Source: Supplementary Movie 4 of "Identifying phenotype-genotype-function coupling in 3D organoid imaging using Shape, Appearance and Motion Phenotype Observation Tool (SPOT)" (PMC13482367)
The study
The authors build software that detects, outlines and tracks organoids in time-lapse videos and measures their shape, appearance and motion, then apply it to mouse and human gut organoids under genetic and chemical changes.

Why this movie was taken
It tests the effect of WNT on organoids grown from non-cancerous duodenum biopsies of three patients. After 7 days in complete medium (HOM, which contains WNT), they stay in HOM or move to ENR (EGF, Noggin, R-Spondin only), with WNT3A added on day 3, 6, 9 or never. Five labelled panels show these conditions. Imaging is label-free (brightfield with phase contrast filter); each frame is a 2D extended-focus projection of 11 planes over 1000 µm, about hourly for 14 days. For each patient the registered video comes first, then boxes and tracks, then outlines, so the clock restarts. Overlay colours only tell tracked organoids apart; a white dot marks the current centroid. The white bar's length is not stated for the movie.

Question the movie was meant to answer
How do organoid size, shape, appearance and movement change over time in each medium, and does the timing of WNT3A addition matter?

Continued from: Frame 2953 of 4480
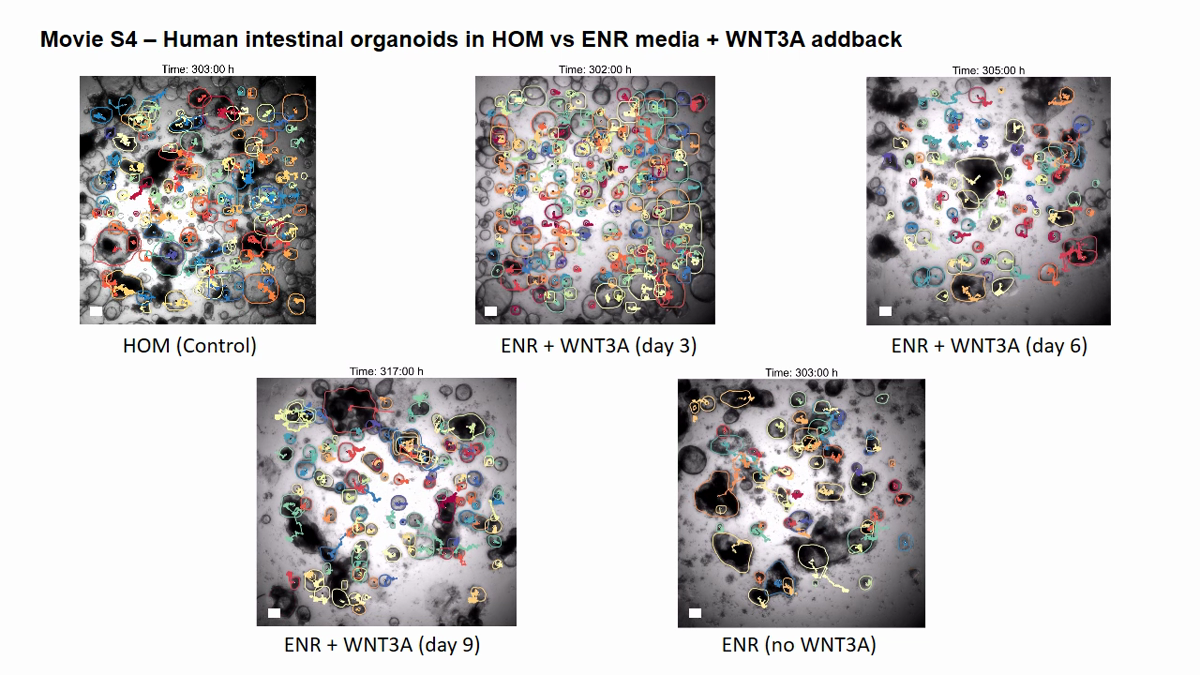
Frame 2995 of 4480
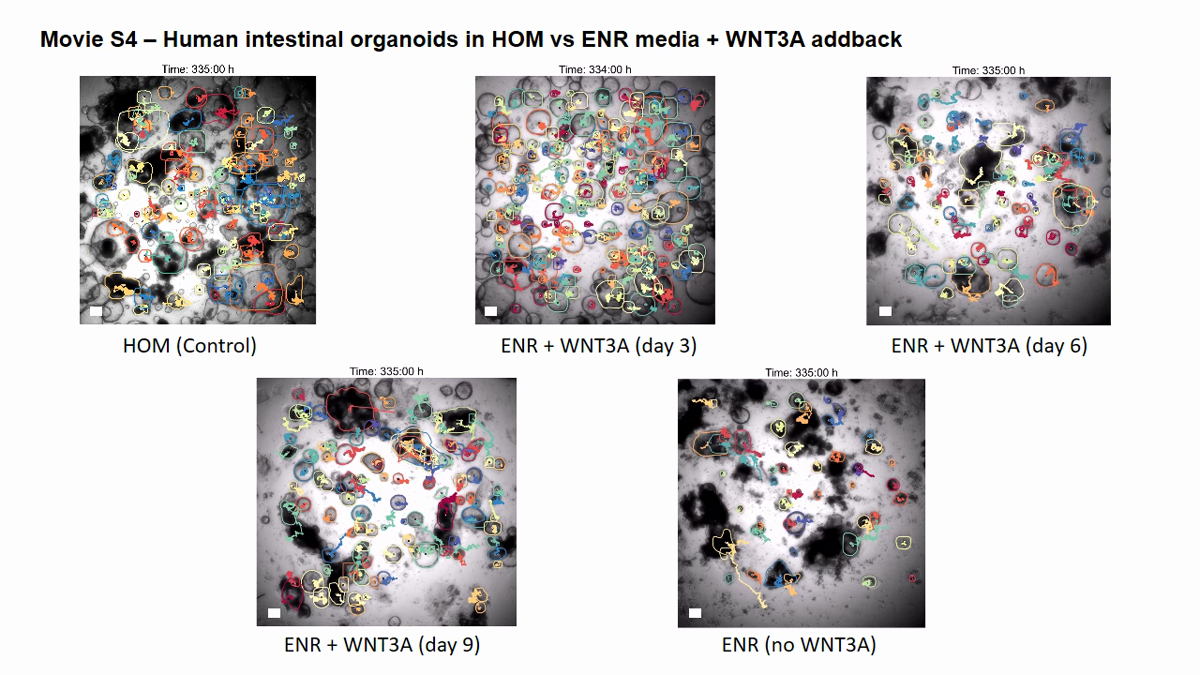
Without WNT3A, epithelial remains are still consolidating in the final day. Two separate dark masses near one well edge come into contact by about 322 h, and by 335 h they form one ragged opaque body. Its lost outline is a tracking failure, not disappearance. Across the well, a diffuse grey cluster condenses into a solid mass between about 316 and 328 h, then holds. Tightening toward a common centre suggests pulling by surviving cells or shrinkage of the matrix between them, although neither is visible here.

Clear cysts can still fail late: one at the same edge, translucent at 309 h, is dark by about 322 to 328 h. Loss of barrier and lumen fluid would explain this, as would shed cells or overlap with a neighbour. Inflation therefore did not guarantee survival.

The day 3 epithelia stay round and separate to 334 h. The day 6 central mass and day 9 clumps barely change, with clear cysts persisting beside them, while HOM retains large inflated cysts among its dark masses.

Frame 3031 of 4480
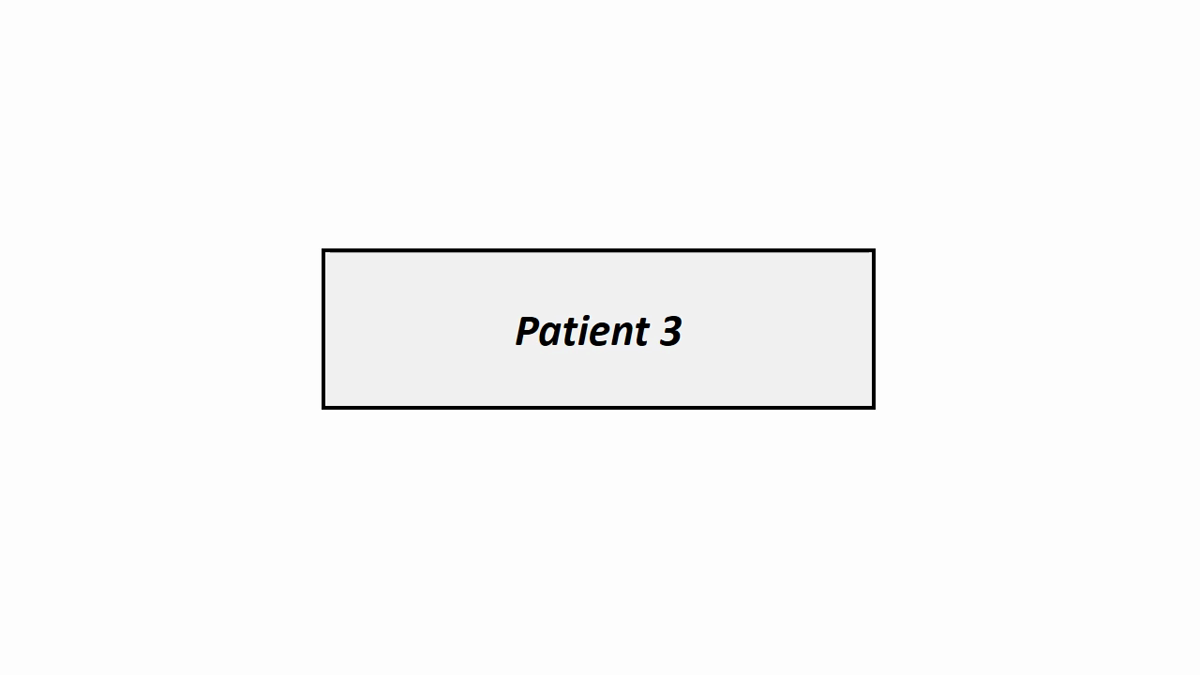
The organoids did not visibly change: this patient's record holds at 335 h and gives way to a title card for Patient 3, so no new biology has passed.

At that endpoint, the day 3 epithelia are still many round, inflated cysts, the day 6 and day 9 wells mix clear cysts with opaque masses, and the no-WNT well is mostly ragged clumps and debris with a few clear cysts left. HOM keeps large cysts among its dark masses.

Patient 3's epithelium is an independent test of that pattern. Donor lines can differ in stem-cell fraction, growth rate and any WNT they make themselves, so the time to failure and the window for rescue may shift. If HOM darkens again only once its cysts become crowded, that would support, though not prove, my guess of nutrient limitation or shed cells. If an uncrowded HOM well darkens, that guess weakens.

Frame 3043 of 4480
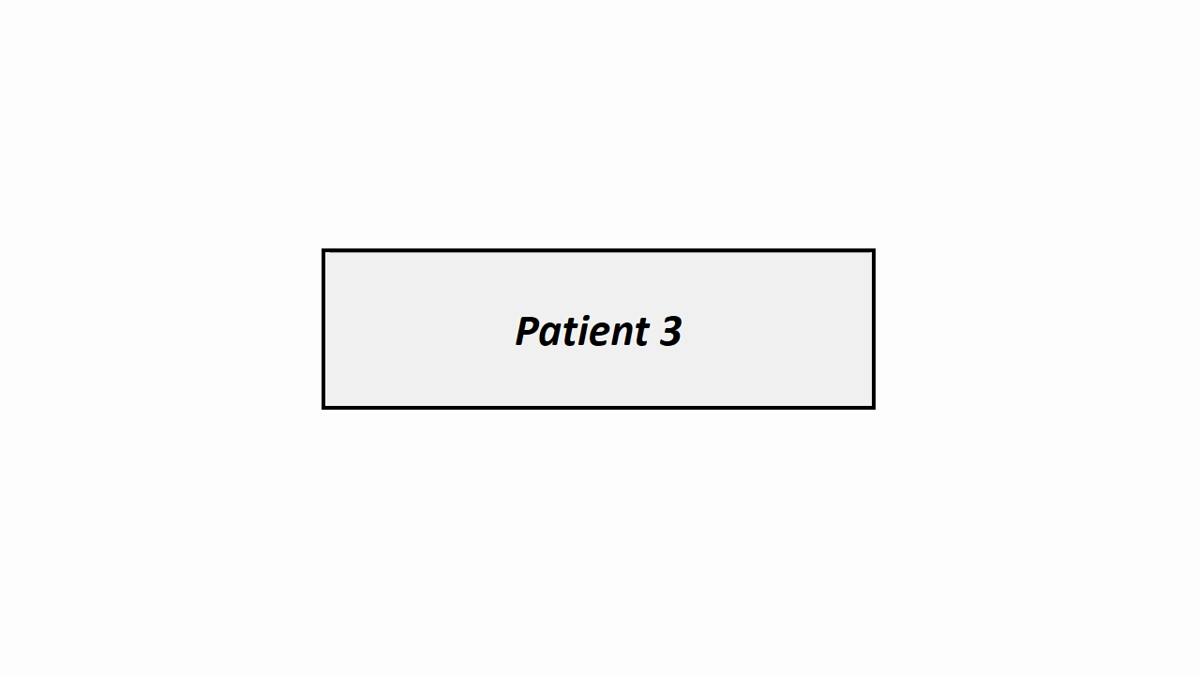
No organoids are in view while the Patient 3 title card stays up, so this interval adds no evidence about growth, collapse or rescue.

The next donor's epithelium can test one open point. In the previous patient, some clear cysts in the day 9 well predated its WNT3A, so survival and rescue could not be fully separated. If Patient 3's cysts have nearly all darkened before a late addition and clear ones then appear, true regrowth from remaining progenitors becomes more likely. If clear cysts persist equally without WNT3A, these epithelia may run down residual signalling more slowly or make some WNT themselves, and label-free images alone could not tell which.

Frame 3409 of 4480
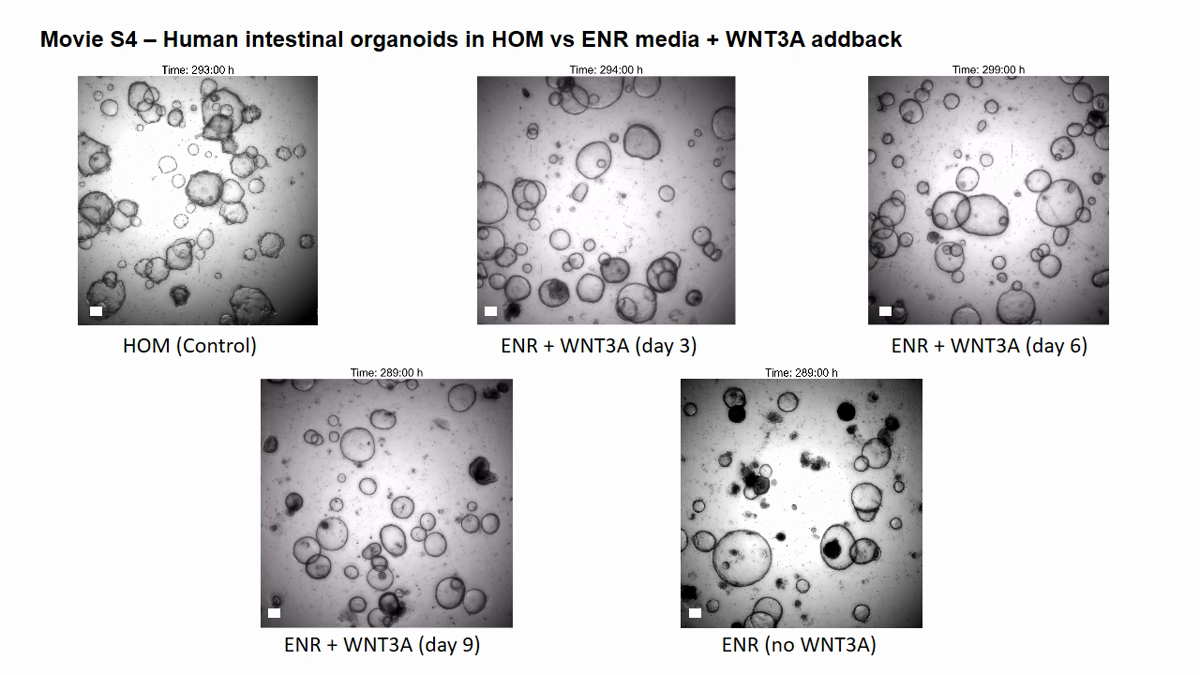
Patient 3's epithelium tolerates WNT withdrawal better, but its organoids diverge sharply. Without WNT3A, most cysts are clear and still widening at 83 h. By about 142 h several are compact, opaque balls, including the initially largest cyst, and these stay black. Neighbours keep inflating, one into a very large cyst that shrinks and darkens near 246 h and again at 276 h, yet is wide and clear at 289 h, so brief darkness is not failure. Another, clear at 276 h, becomes part of a dark clump by 289 h.

Individual dark organoids recover after WNT3A. In the day 6 well, three cysts dark or grey at 138 h begin to clear by about 159 to 165 h and are wide and clear by about 187 to 194 h. In the day 9 well, a ball dark from about 127 to 236 h lightens over the next day and is twice as wide by about 300 h. Surviving progenitors probably resumed division. However, some day 9 cysts widened before addition and one grey no-WNT cyst also clears near 200 h, so WNT3A cannot take all the credit.

HOM cysts expand, but several are already rough-walled by about 134 to 153 h and more by 293 h. With open space between them, roughness needs another cause, such as partial deflation, folding or differentiation. Widespread opaque masses do not form here, which still fits crowding as a cause of the previous donor's collapse.

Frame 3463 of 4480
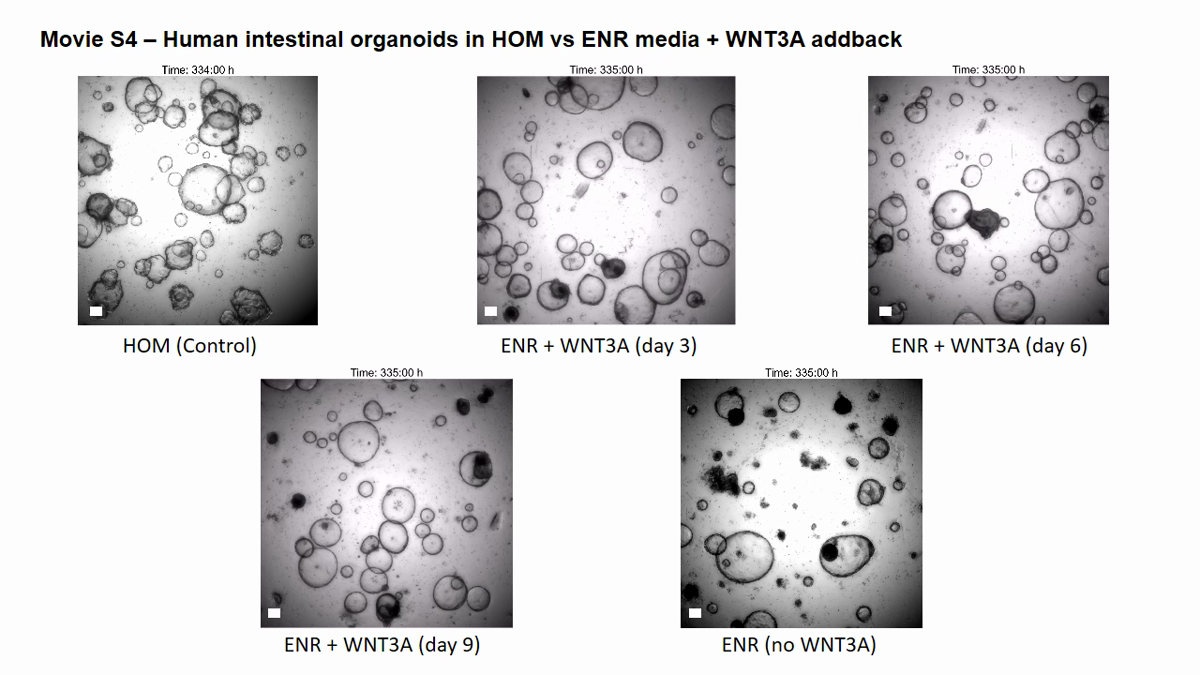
Patient 3's cysts cycle between leaking and refilling, so darkness alone does not mark death. Without WNT3A, the very large cyst shrinks and darkens by 311 h, then clears and refills by 324 h, with a shallower dip at about 330 h. A day 3 cyst does the same, dark at about 323 h and widely inflated by 335 h. Organoids from other tissues also inflate, collapse suddenly and expand again (PMC7903752), which is explained there by secretion raising lumen pressure until the cell layer ruptures; fluid escapes, and resealed cells pump again. Refilling within hours fits this better than new growth.

HOM cysts leak too: a large rough one is dark at 293 h, wide and clear at 302 h, dark again at 310 to 320 h and clear at 334 h. This strengthens partial deflation as one cause of rough walls, and shows that leaking does not require WNT loss.

Not all recover: a large day 6 cyst, clear at 299 h, darkens by 306 h and contracts to a ragged mass. Neighbours also seem to fuse. In the no-WNT well, two overlapping cysts share one outline by 330 h, so enlargement can come from joining lumens as well as division.

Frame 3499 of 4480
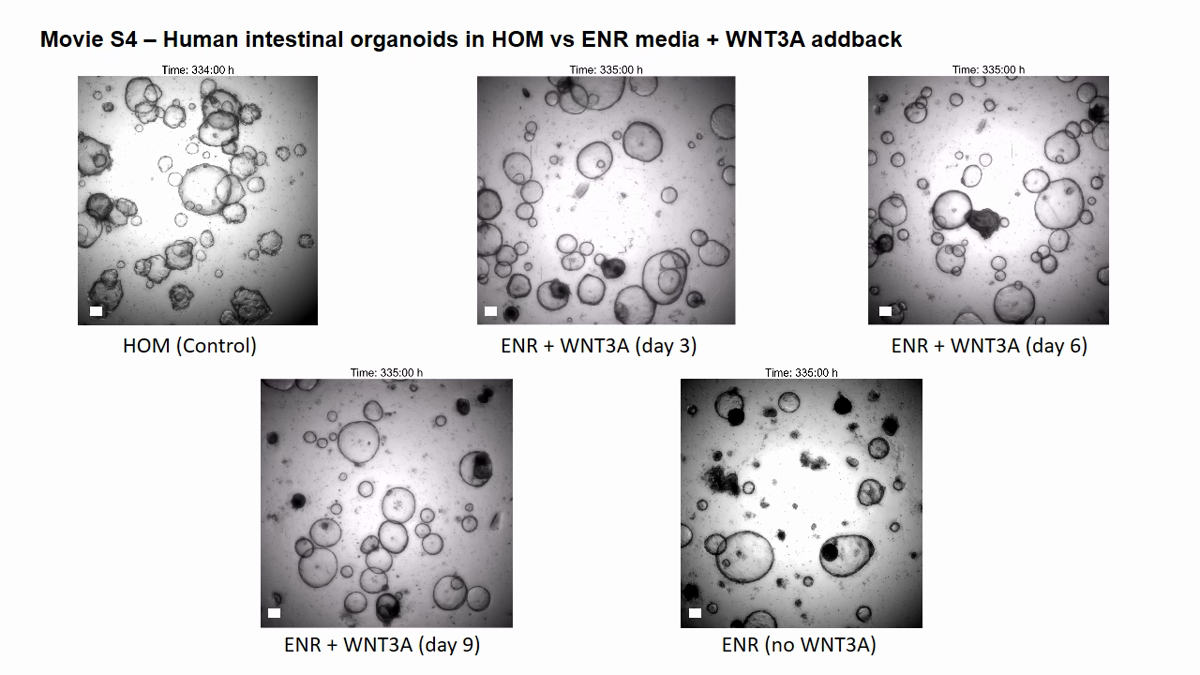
The organoids did not visibly change: the record is held at its last time point (334 h for HOM, 335 h for the other wells), so this stillness says nothing about whether the leaking and refilling has stopped.

The held endpoint does show how this donor's epithelia differ by medium. In all three WNT3A wells, most cysts are smooth and round with a few opaque bodies among them, so even the day 9 addition ends with many intact, fluid-filled epithelia. Without WNT3A, large clear cysts sit beside black, compact balls and scattered fragments, which suggests that some organoids lost their epithelium while others kept a working barrier.

HOM epithelium is mostly rough and lobed, though it kept WNT throughout. HOM is a complete medium and probably differs from ENR plus WNT3A in more than WNT, so its wall shape may reflect other factors, as well as partial deflation or folding.

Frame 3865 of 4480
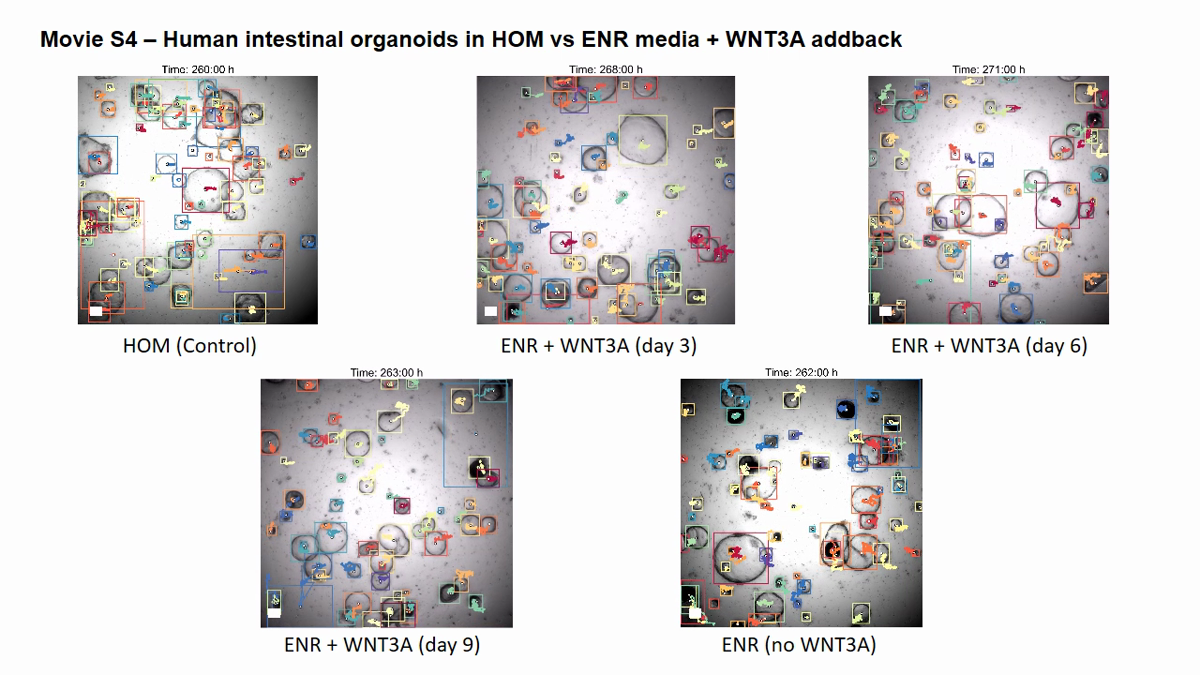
The replay, now with tracks, shows that Patient 3's epithelia mostly fail or grow where they sit, one organoid at a time. In the no-WNT well, the initially largest cyst is clear at 49 h and dark by 103 h, while another is clear at 103 h and dark by 157 h. Both stay opaque in place to 262 h, so this looks like lasting loss of lumen, unlike the brief leak-and-refill cycles. Their staggered timing suggests that each organoid probably has its own reserve of progenitors or residual WNT signalling.

Most tracks stay short, so the matrix probably still holds here and Patient 2's mass gathering is not inevitable after WNT loss. One day 3 cyst inflates steeply between 163 and 213 h and is wider at 268 h than at its 335 h endpoint, consistent with leaking.

The tracks confirm recovery of individual day 6 organoids: three that are dark or grey at 145 h, just after WNT3A, clear in place and have widened strongly by 188 h, and their identities hold throughout. This is the best case here for rescue rather than mere survival. The day 9 well is less clear-cut, since some cysts already widen by 209 h, before their WNT3A.

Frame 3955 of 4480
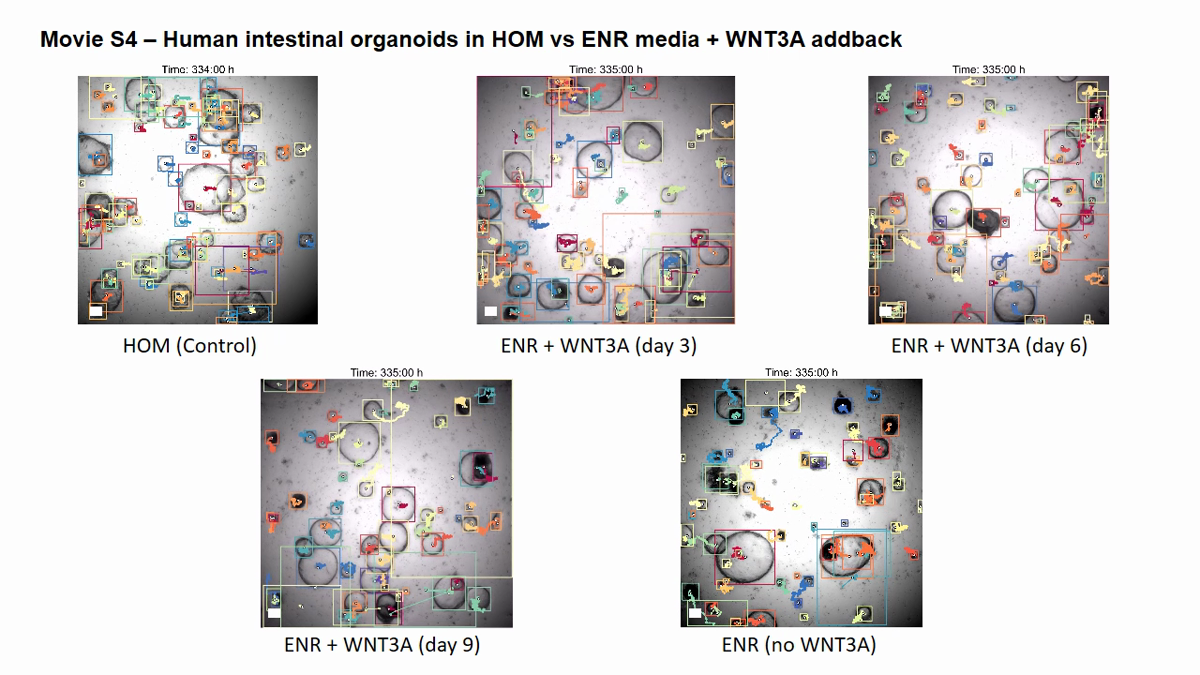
Patient 3's epithelia now show three distinct fates: repeated leaking, joining, and collapse. Without WNT3A, the very large cyst shrinks and greys at about 276 h, is clear and wide by 290 h, dips again near 312 h and has refilled by 325 h, with a slighter dip near 331 h. With its earlier collapse at about 240 to 247 h, that makes three deep cycles some 30 to 36 h apart, the first taking roughly a third off its diameter. This strengthens the rupture-and-reseal reading: probably steady ion-driven secretion rebuilds pressure until the wall gives way. The cells must therefore still pump and seal, although that does not show they are dividing.

Nearby, a cyst with a dark core and its clear neighbour press together, overlap by 305 h and share one contour by 335 h, suggesting fusion. Another clear cyst becomes part of an opaque clump by 290 h and never refills; the clump later frays, as expected if the epithelium lost cohesion.

WNT3A does not prevent collapse: one large day 6 cyst contracts to a black mass, while its touching neighbour ends clear. In the day 9 well, several cysts widen markedly after 263 h, and one formerly dark ball clears and inflates, consistent with renewed growth, though lumen filling also contributes.

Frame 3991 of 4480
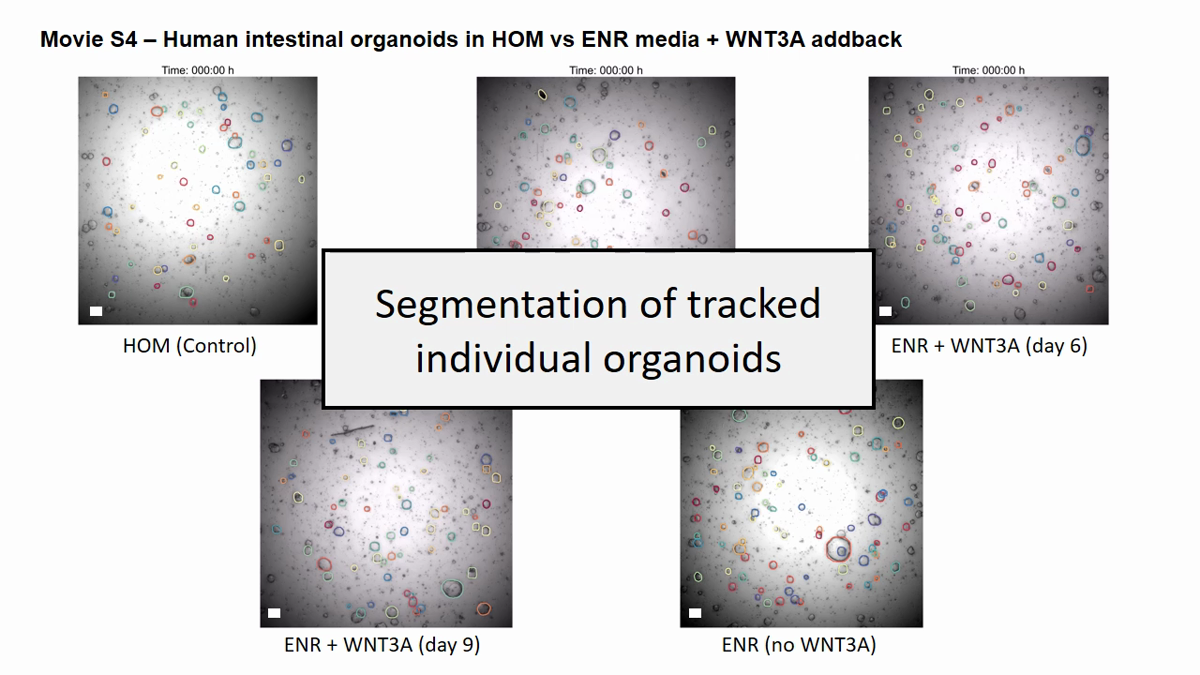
Patient 3's organoids did not change here: the record holds at its endpoint (334 h for HOM, 335 h elsewhere), then restarts at 0 h with outlines, so no large cysts shrank and no dark bodies cleared.

The baseline shows mostly small, round, separate epithelia in every visible well, so the later spread of sizes and fates arose largely during the test. The no-WNT well has one clear exception: a cyst already much larger than its neighbours, with a small cyst inside or across it and two small clear cysts flanking it. In the earlier replays this large cyst is the one that blackens by about 103 h and stays as a compact ball, while its small neighbours grow into clear cysts around it. A larger start therefore did not protect this epithelium from WNT loss; it may even have carried more cells that needed renewing. The other large endpoint cyst in that well arises where only small ones are seen now.

Fine specks between cysts are probably fragments or single cells that never formed a lumen, so debris alone does not indicate later death.

